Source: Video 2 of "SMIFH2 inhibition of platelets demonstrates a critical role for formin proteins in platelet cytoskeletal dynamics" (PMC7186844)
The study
Formins are proteins that help assemble actin filaments. The authors treat mouse and human platelets with SMIFH2, a drug that inhibits the formin FH2 domain, and examine platelet shape, actin and microtubules.

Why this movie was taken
It is a control, without SMIFH2, for comparison with movies of treated platelets. Live platelets from a Lifeact-GFP mouse, loaded with SiR-Tubulin, are placed on fibrinogen-coated coverslips and filmed in one focal plane. Upper right: F-actin (Lifeact-GFP). Lower left: microtubules (SiR-Tubulin). Lower right: morphology in transmitted light. Upper left: merge, with actin green and microtubules magenta. The clock, apparently min:s, runs from 00:00 to 26:35, with about 5 s between distinct frames (inferred from the frame count). The scale bar is probably 5 µm, as in the matching figure.

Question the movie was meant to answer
What do the shape, F-actin and microtubules of untreated platelets do over time on fibrinogen?

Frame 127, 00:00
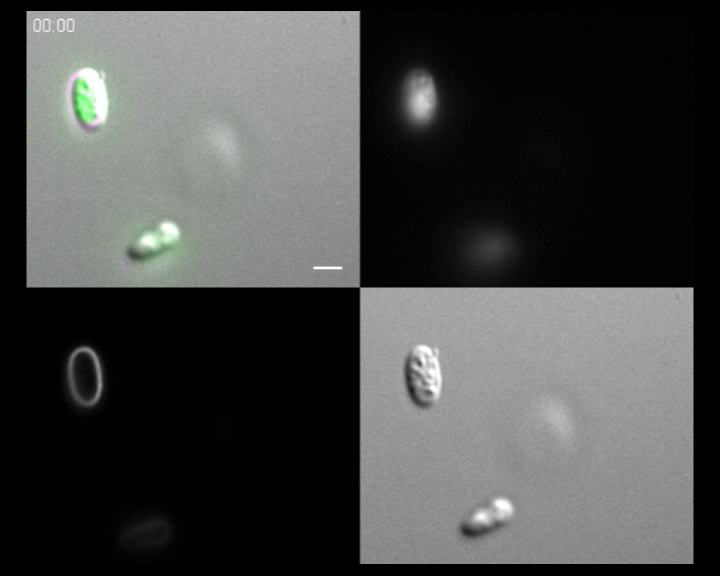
Platelets are anucleate fragments of megakaryocytes that patrol the blood as flat discs and, at a wound, stick and spread to help seal it. The resting disc is braced by the marginal band, a coil of microtubules under its rim, together with a spectrin-actin membrane skeleton. From other work, integrin αIIbβ3 binding to fibrinogen signals actin to assemble into filopodia, nodules and lamellipodia, while the band is reorganised. Formins can nucleate and elongate actin filaments and also influence microtubules, so this untreated sequence sets the baseline against which SMIFH2 can be judged.

At the start, spreading has not visibly begun. The upper platelet is a compact oval at the focal plane, and SiR-Tubulin outlines a smooth, closed ring along its edge: an intact marginal band. Lifeact-GFP fills the body with some unevenness but no clear fibres or actin-rich fringe, though the probe's unbound pool and light from above the focal plane could hide fine structures. One tiny projection at its margin may be an early filopodium. The lower platelet's faint, blurred band suggests that it lies mostly above this plane, probably still settling. A third, very blurred body with almost no fluorescence is probably another cell higher in the medium.

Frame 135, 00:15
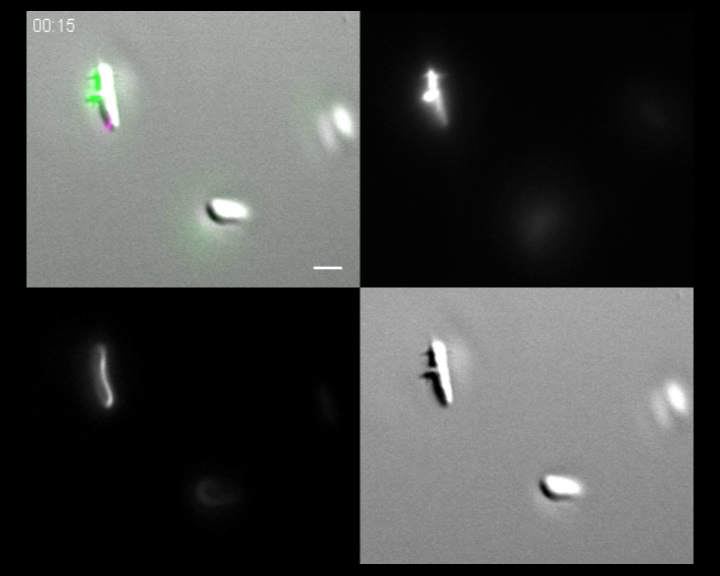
Activation has begun in the upper platelet, which within 15 seconds sends out actin-rich projections while its marginal band persists. The tiny projection noted earlier grew into a short, Lifeact-positive extension by 00:05, supporting its reading as an early filopodium. More projections and a bright actin focus followed, and by 00:15 Lifeact-GFP is concentrated in intense foci at the bases of short spikes on one face. Viewing the cell side-on adds some brightness, but its dimmer lower end suggests real local actin assembly, probably driven by early integrin signalling.

The band's change from oval to slightly bent line is best explained by the disc tipping onto its edge: the line keeps the ring's full length, and the body narrows with it. Depolymerisation is unlikely. The new spikes may be gaining adhesion and pulling the cell over, although flow could also turn it.

The other two cells drift and tumble, so they are not yet attached; the third, now sharper, shows a faint tubulin line and is probably a platelet.

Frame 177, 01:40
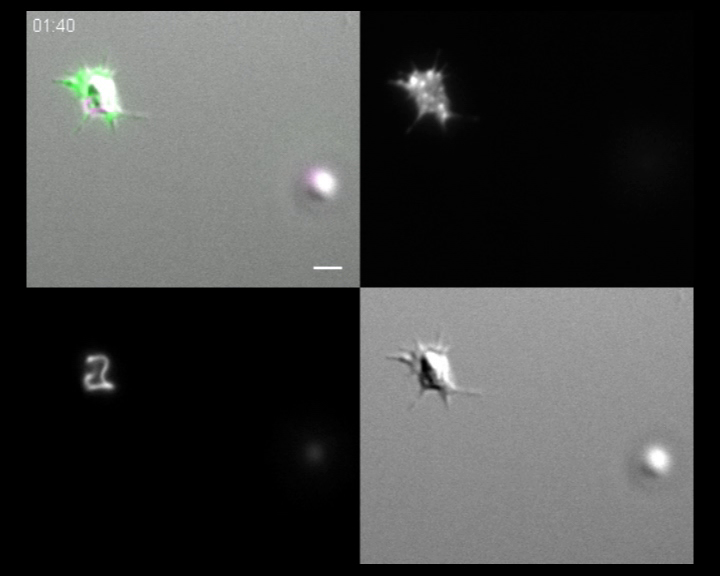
The upper platelet has anchored and is remodelling into a spiky cell, while neighbours still drift past. Filopodia surround its margin by about 00:45, and the longest lengthens until about 01:10 to 01:20. After that the outline changes little, so the fast phase lasts about a minute. Lifeact-GFP first remains concentrated in a bright central mass, then resolves into many discrete foci across the body as filopodia persist. These are probably actin nodules, which in other work depend on Arp2/3 and WASp, and are rich in the adhesion proteins talin and vinculin but poor in integrin at their core (PMC4458878). No broad lamellipodium is visible yet.

The marginal band reopens from a line into a pinched figure-eight at 00:30, then folds into a compact, convoluted loop, its long axis shortening from about 2.3 to 1.6 scale bars. Its reappearance confirms that it had not depolymerised. Much of its contour remains in a smaller footprint, suggesting buckling. Actomyosin contraction could compress it from outside, or motor-driven microtubule sliding could lengthen and coil it; a twisted ring seen in projection may contribute.

One passing platelet is already rounded, and from 00:55 to 01:15 its blurred SiR-Tubulin stays a single spot however it turns, so its band has probably compacted in suspension.

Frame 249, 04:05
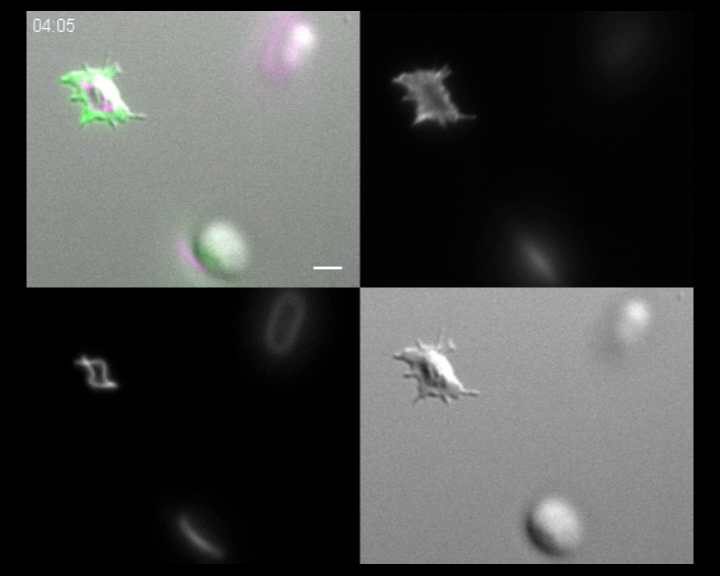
The anchored platelet is shifting from spikes to spreading: actin membrane fills the gaps between filopodia, so its star becomes a broader, webbed polygon. The long, thin filopodia shorten into stubs as the margin advances around their bases. The interior Lifeact foci fade mostly by 02:50, leaving smoother F-actin with a brighter edge. Actin is probably being redistributed from nodules to Arp2/3-driven marginal sheets, although bleaching may contribute to the overall dimming. Spreading remains modest, with no broad circular lamellipodium.

The marginal band stays continuous but is refolded gradually from a compact loop into an angular one, with points drawn toward two opposite corners of the cell. Adhesion and actin tension may be pulling it outward as the body flattens; microtubule sliding could also contribute. SiR-Tubulin, being taxane-based, may itself favour its persistence.

Passing platelets remain unattached. Their bands appear as rings or lines as they tumble, supporting the earlier tipping interpretation.

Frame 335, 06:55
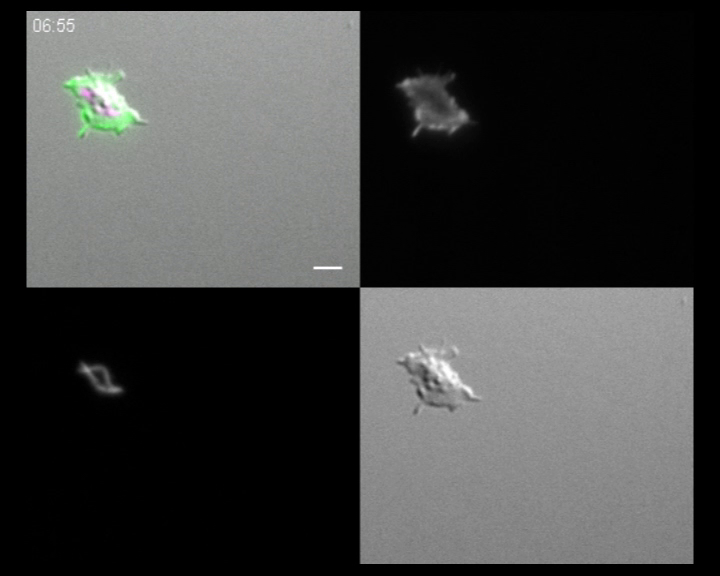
The anchored platelet is flattening more than it is widening. Its high, smooth ridge in transmitted light gives way to a low, bumpy centre, probably granules and membrane folds showing through as the body thins. Its footprint grows only modestly, mostly where the lower margin fills the gaps between spikes. Lifeact-GFP strengthens along that margin by 05:00 and stays brighter at the edge than in the interior, consistent with local Arp2/3-driven sheet assembly, although the thicker middle is not where the signal is highest.

Protrusion has not ended: one lower filopodium lengthens again between about 05:55 and 06:55, so spikes and sheets coexist. Parallel-bundle growth at filopodial tips could involve formins, but this control cannot show that.

The marginal band remains a closed, angular loop with points at two opposite corners. It changes far less than the actin edge, so this flattening needs no band disassembly. The unattached neighbours have left by 05:00.

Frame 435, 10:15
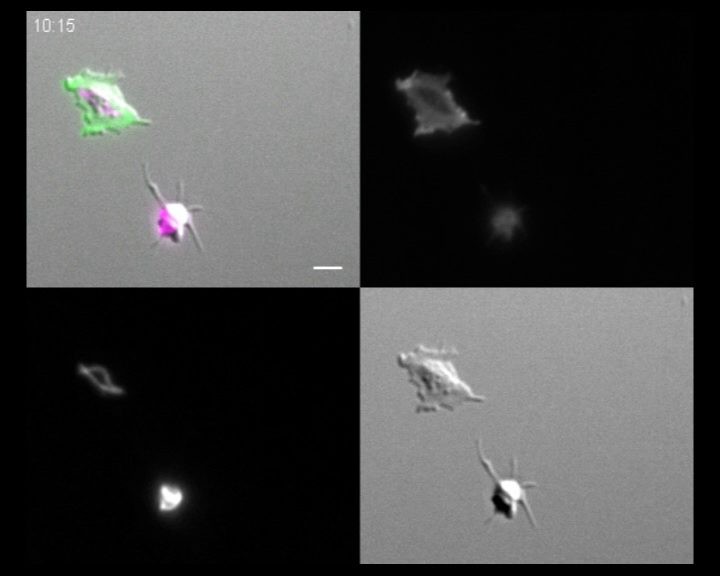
A second platelet lands already changed in shape, so the field now holds two stages of one response. It drifts in as a rounded body at 09:05 to 09:10 and by 09:15 has settled, in focus, with one filopodium already standing. Its longest filopodium, roughly 1.5 scale bars, is not seen growing out: at 09:25 a faint streak points from one side, and by 09:30 a long, sharp one lies at another angle, so it probably swung down from above focus. Others appear to extend in view; one, absent at 09:50, reaches about a scale bar by 10:15, implying rapid actin elongation if it did not also tilt into focus. The weak, mostly diffuse Lifeact-GFP may reflect low expression or a body still standing above the focal plane.

Its SiR-Tubulin is already a compact, notched mass on arrival, probably a tightly folded marginal band. Rounding, folding and perhaps some filopodia therefore probably began before it touched down, for example through soluble agonists such as ADP. The thick body and less bleaching would add brightness.

The first platelet is near a plateau. The long lower filopodium is gone by 07:30, retracted or absorbed by the margin, and its footprint then hardly grows. Lifeact foci still shift along its edge, so actin keeps turning over around a nearly unchanged band.

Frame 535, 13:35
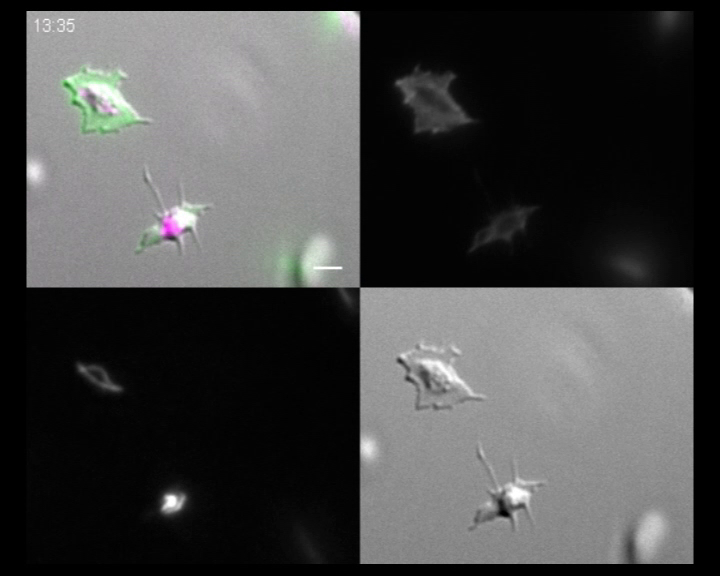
The second platelet repeats the first one's switch from spikes to sheets. Membrane webs begin filling gaps between filopodia on two opposite sides by 11:25 to 11:55, roughly two minutes after it landed, and the larger web widens until about 12:30 before slowing. Lifeact-GFP changes from a diffuse blur to sharp lines along web edges and filopodia, probably Arp2/3-built sheets spanning older bundles. This sharpening supports the idea that the body had stood above focus, although lower expression could still explain its dimness. The longest filopodium persists while another shortens, so conversion is local.

Its folded marginal band stays compact beneath the thick body as actin advances, so early sheets do not need the band to expand with them. Passing platelets show open, rounded bands at 13:00, consistent with folding accompanying activation.

The first platelet holds its footprint and closed band. Its lower margin smooths, and its bumpy centre becomes more distinct from the flat periphery, possibly through granule centralisation.

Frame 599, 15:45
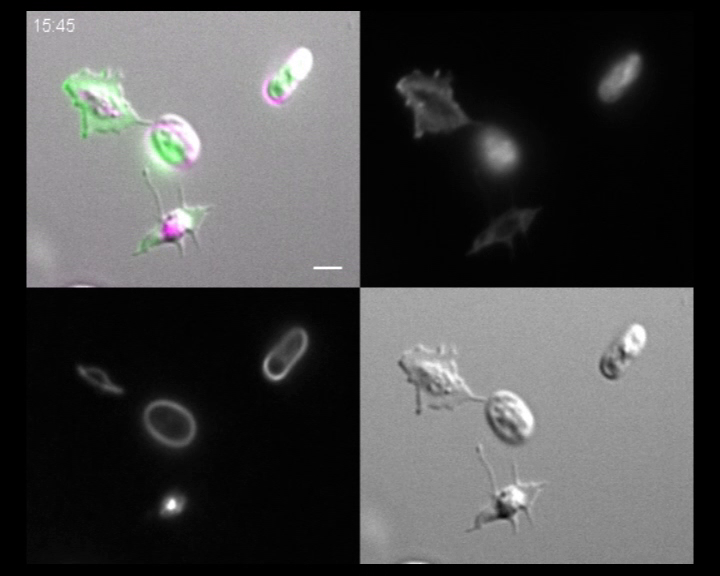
Both anchored platelets are near a plateau while two discoid newcomers come close to the surface, so resting and activated bands can be compared side by side. One newcomer reaches the tip of the first platelet's pointed extension by 15:40 to 15:45; they touch in projection, but adhesion is unproven. The other turns almost in place from 15:05, perhaps settling or loosely tethered. Both have smooth outlines, no filopodia and open oval bands, the narrower one probably tilted. This strengthens the link between band folding and activation. Their brighter Lifeact-GFP probably reflects thicker bodies and less bleaching rather than more assembled actin.

The first platelet's sheet edges hold their place. Between 15:35 and 15:45 a corner spike on its lower margin and a short Lifeact-rich spike on its upper margin each lengthen by roughly 0.2 scale bars, so filopodia still turn over beside a stationary sheet. Contact with the newcomer is a speculative trigger. Its band stays closed.

The second platelet keeps its long filopodium and webs, and a few bumps appear over its centre, perhaps granules showing as the body thins. Its SiR-Tubulin dims gradually, and by about 14:50 the notched mass has become one bright spot within a dimmer halo. Bleaching, focus or tighter folding could do this, so disassembly cannot be inferred.

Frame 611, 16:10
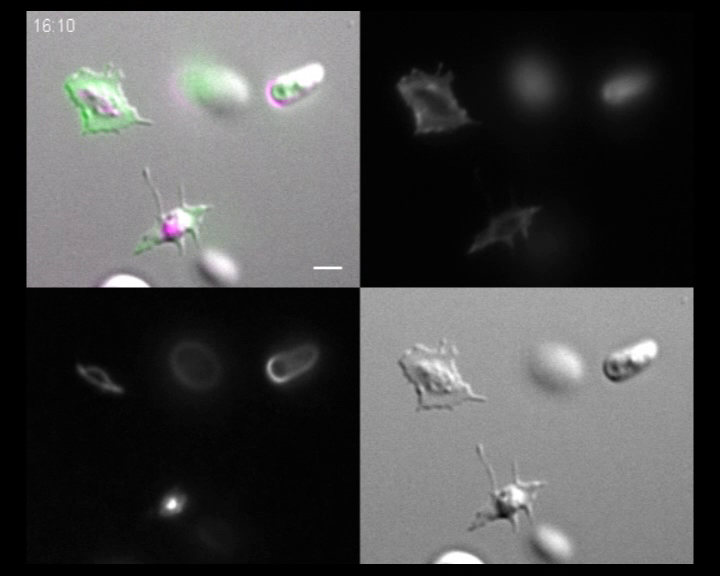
The newcomer at the tip of the first platelet's extension fails to attach: it turns beside the tip until about 16:00, separates by 16:05 and is blurred and moving away by 16:10. Its marginal band stays an open ring throughout, so brief apparent contact did not trigger visible filopodia or band folding. Probably its integrins were not activated enough for firm adhesion, or the two cells only overlapped in projection.

The other newcomer pivots, its lower end almost stationary as the opposite end swings. SiR-Tubulin becomes sharper and brighter at that end, suggesting tilt, with a point tether there possible. It too remains smooth, with an open band.

The first platelet draws its lower corner spike back by 16:00 to 16:05, while the sheet's lower edge stays where it was. Lifeact-GFP brightens at the same time along the adjoining side of the cell, so the spike's actin may be giving way to renewed sheet assembly there. A spike on the upper margin lengthens a little more, so filopodia are renewed one by one. The band barely changes. The second platelet's compact band persists, arguing against its complete disassembly.

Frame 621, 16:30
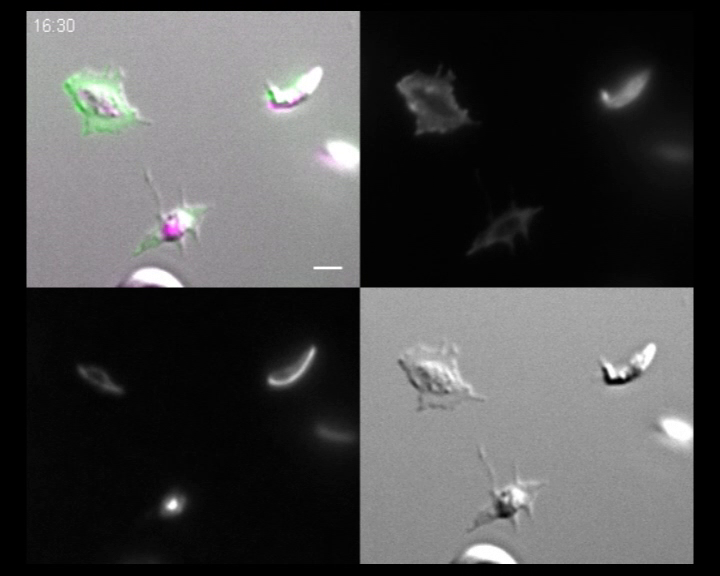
The pivoting newcomer now appears to be activating, giving this field a third start of the same response. Its marginal band is a sharp, open oval at 16:20, narrows by 16:25 and is a curved line by 16:30. As in the first platelet, SiR-Tubulin still spans nearly the cell's full length, so tipping onto the edge explains the change better than depolymerisation. A flat ring seen edge-on would give a straight line, however, so the curve suggests that the band and body are also bending, possibly the start of buckling.

A small Lifeact-GFP focus appears by 16:25 at the end that had stayed nearly still, and a short projection stands there by 16:30. This strengthens the case for a tether at that end, where integrin signalling probably triggers local actin assembly, although edge-on thickness may add brightness.

The two spread platelets keep their footprints and bands, while other platelets pass without attaching.

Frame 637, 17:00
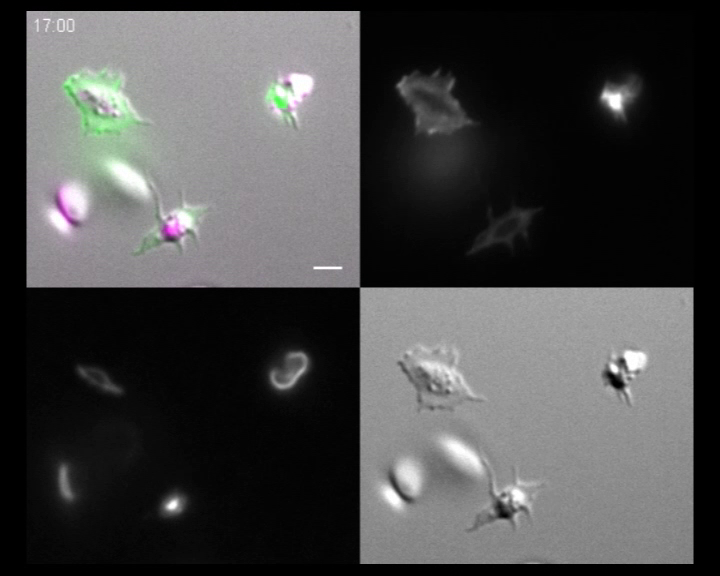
The newly tethered platelet is now clearly activating, with actin assembly starting at one end before the whole cell rounds up. Lifeact-GFP intensifies at the tethered end by 16:45, a spike projects from there and lengthens by 16:50, and by 17:00 bright actin masses and several short spikes occupy that side. The opposite end remains smoother and dimmer, probably because adhesion signalling is local, although it may also stand above focus.

Its marginal band starts to reopen at the same end: the curved line shows a small loop there from 16:40 to 16:50 while the far half is still edge-on, and by 17:00 the whole band is a pinched, bean-shaped loop and the body has shortened. The first platelet followed the same sequence, so the line was again a continuous ring seen on edge. The tethered end may be laid flat first as it adheres. The pinch fits buckling, perhaps under actomyosin contraction, though tilt could contribute.

A smooth passing platelet shows a line, an open ring and then a curved line as it tumbles, so the curvature noted at 16:30 was weak evidence for buckling on its own. The two spread platelets barely change.

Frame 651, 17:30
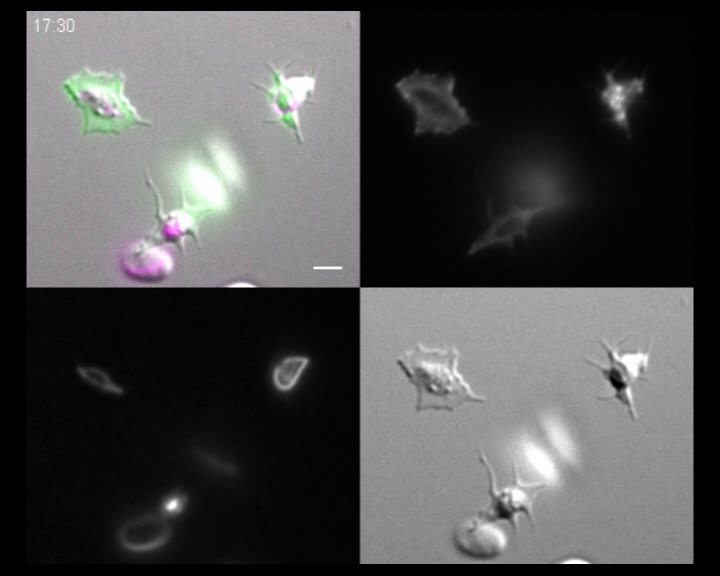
The third platelet now extends filopodia all around, so a response that began at one end has spread over the whole cell in about 30 s. Its lower spike lengthens, spikes appear on the smoother side from 17:15, and several radiate by 17:30. Lifeact-GFP resolves from one intense mass into multiple foci by 17:25, as in the first platelet; these are probably actin nodules, perhaps each marking a new adhesion.

Its marginal band opens from a pinched bean into a D-shaped loop by 17:15 while its long axis shortens further, from about 1.9 to 1.6 scale bars; seen edge-on it had spanned about 2.3. The band is thus being drawn in as the cell rounds, probably by cortical contraction, even as the pinch disappears. The pinch at 17:00 was transient and weak evidence for lasting buckling; tilt may explain more of it, or the band recoiled elastically. Vigorous filopodial growth clearly does not require a tightly folded band.

A tumbling platelet comes to overlap the second one from 17:15 and pivots there, its band an open ring by 17:25. Fibrinogen bridging is possible, but its very weak Lifeact-GFP hides any actin response. The two spread platelets barely change.

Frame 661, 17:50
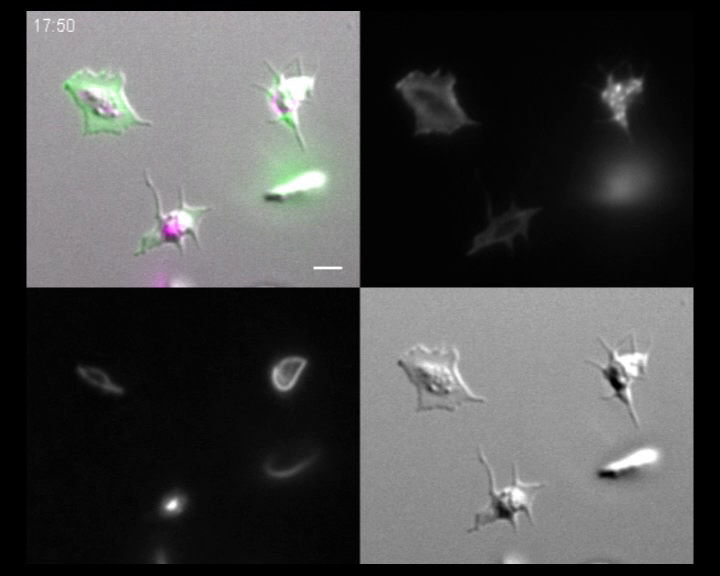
The third platelet is still building filopodia, but now extends existing ones more than it changes shape. Its lower spike lengthens by roughly a quarter of the scale bar in 20 s, and spikes on the opposite side become longer and more distinct. Lifeact-GFP stays in several bright foci across the body, so the probable nodules persist alongside growing filopodia and no webs yet fill the gaps. The marginal band keeps its D-shaped loop, so its partial reopening was not a passing tilt and filopodial growth continues without tight folding.

The platelet overlapping the second one separates by 17:40 and drifts away, its band still an open ring, so any fibrinogen bridge was weak or absent. Another smooth platelet comes close to the third one's lower filopodium at 17:45, then turns edge-on by 17:50, its band a curved line. It shows no spikes, so capture is not established. The two spread platelets barely change.

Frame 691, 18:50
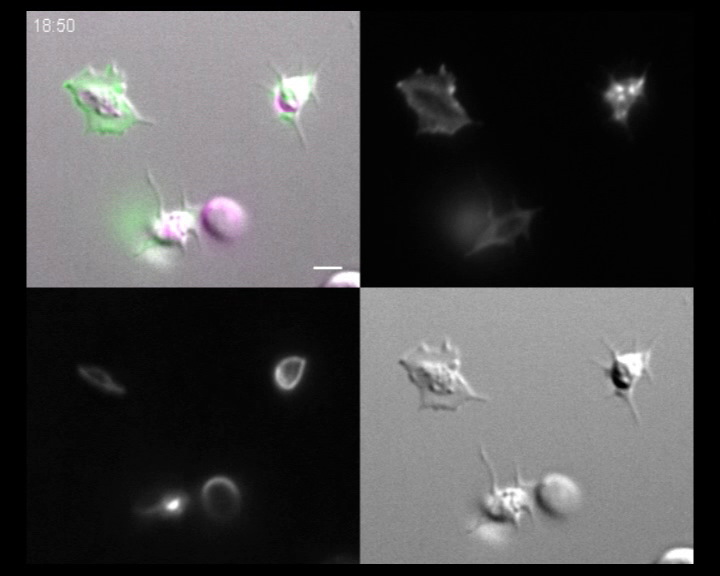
The third platelet has passed from rapid filopodial growth into a slower, still spiky phase. Its lower filopodium lengthens slightly until about 18:10 to 18:20, then shortens by roughly a third of the scale bar by 18:50, and the spikes around the body persist without clear webs between them. Lifeact-GFP gathers into three or four bright foci in the upper body, two of which hold their positions from 18:30 to 18:50. That is as long as the median life of a nodule in other mouse platelets, 22 s (PMC4458878). Its D-shaped band shrinks only slightly.

The first platelet remodels locally. On its upper margin two neighbouring spikes merge into one, which by 18:50 stands about 0.4 scale bars further out, with bright Lifeact foci along the adjoining side. The edge between the spikes does not retreat, so bundle growth, rather than sheet retraction, best explains the notched outline, and its plateau is still dynamic.

The platelet beside the third one's filopodium overlaps its tip at 17:55, then leaves, confirming that it was not captured. A smooth disc with an open band drifts past the second platelet, below it at 18:35 and beside it at 18:50. Its almost undetectable Lifeact-GFP suggests that expression varies between platelets, making low expression a more plausible reason for the second platelet's dimness.

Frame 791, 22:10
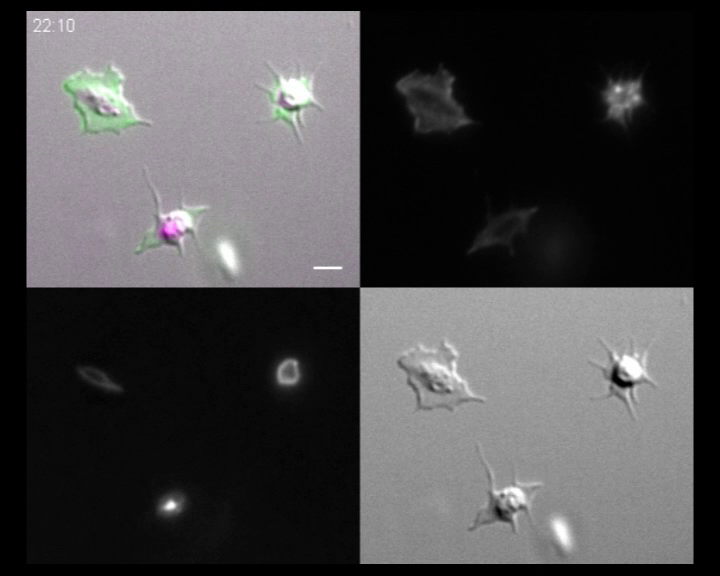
The third platelet stays spiky for most of this interval, then contracts into a rounder, more symmetrical star between 21:30 and 22:10. Until then its marginal band holds a teardrop shape, shrinking slowly, with the point toward one upper corner. By 22:10 that corner has drawn in, the band is a smaller, slightly notched ring with about a fifth less area than at 21:30, and spikes radiate more evenly. Loss of adhesion at the corner, followed by actomyosin contraction, could compact the band, although tilt might also shorten its outline.

Lifeact-GFP is dominated by two foci that barely move between 18:50 and 20:45, and one of them is still there at 22:10, after several smaller foci have joined it. Single nodules in other mouse platelets last a median of 22 s (PMC4458878), so these are either unusually stable actin structures, perhaps at firm adhesions, or sites where nodules re-form repeatedly. Over five minutes after its first actin focus, this platelet still lacks broad webs, which the second formed within about two minutes of landing. The second landed already rounded and spiky, however, so the two clocks may not start at the same stage.

The second platelet keeps its long filopodium, webs and compact band, and the first keeps its notched margin and closed band. The disc that passed the second has left by 19:25, and later passers-by also fail to attach.

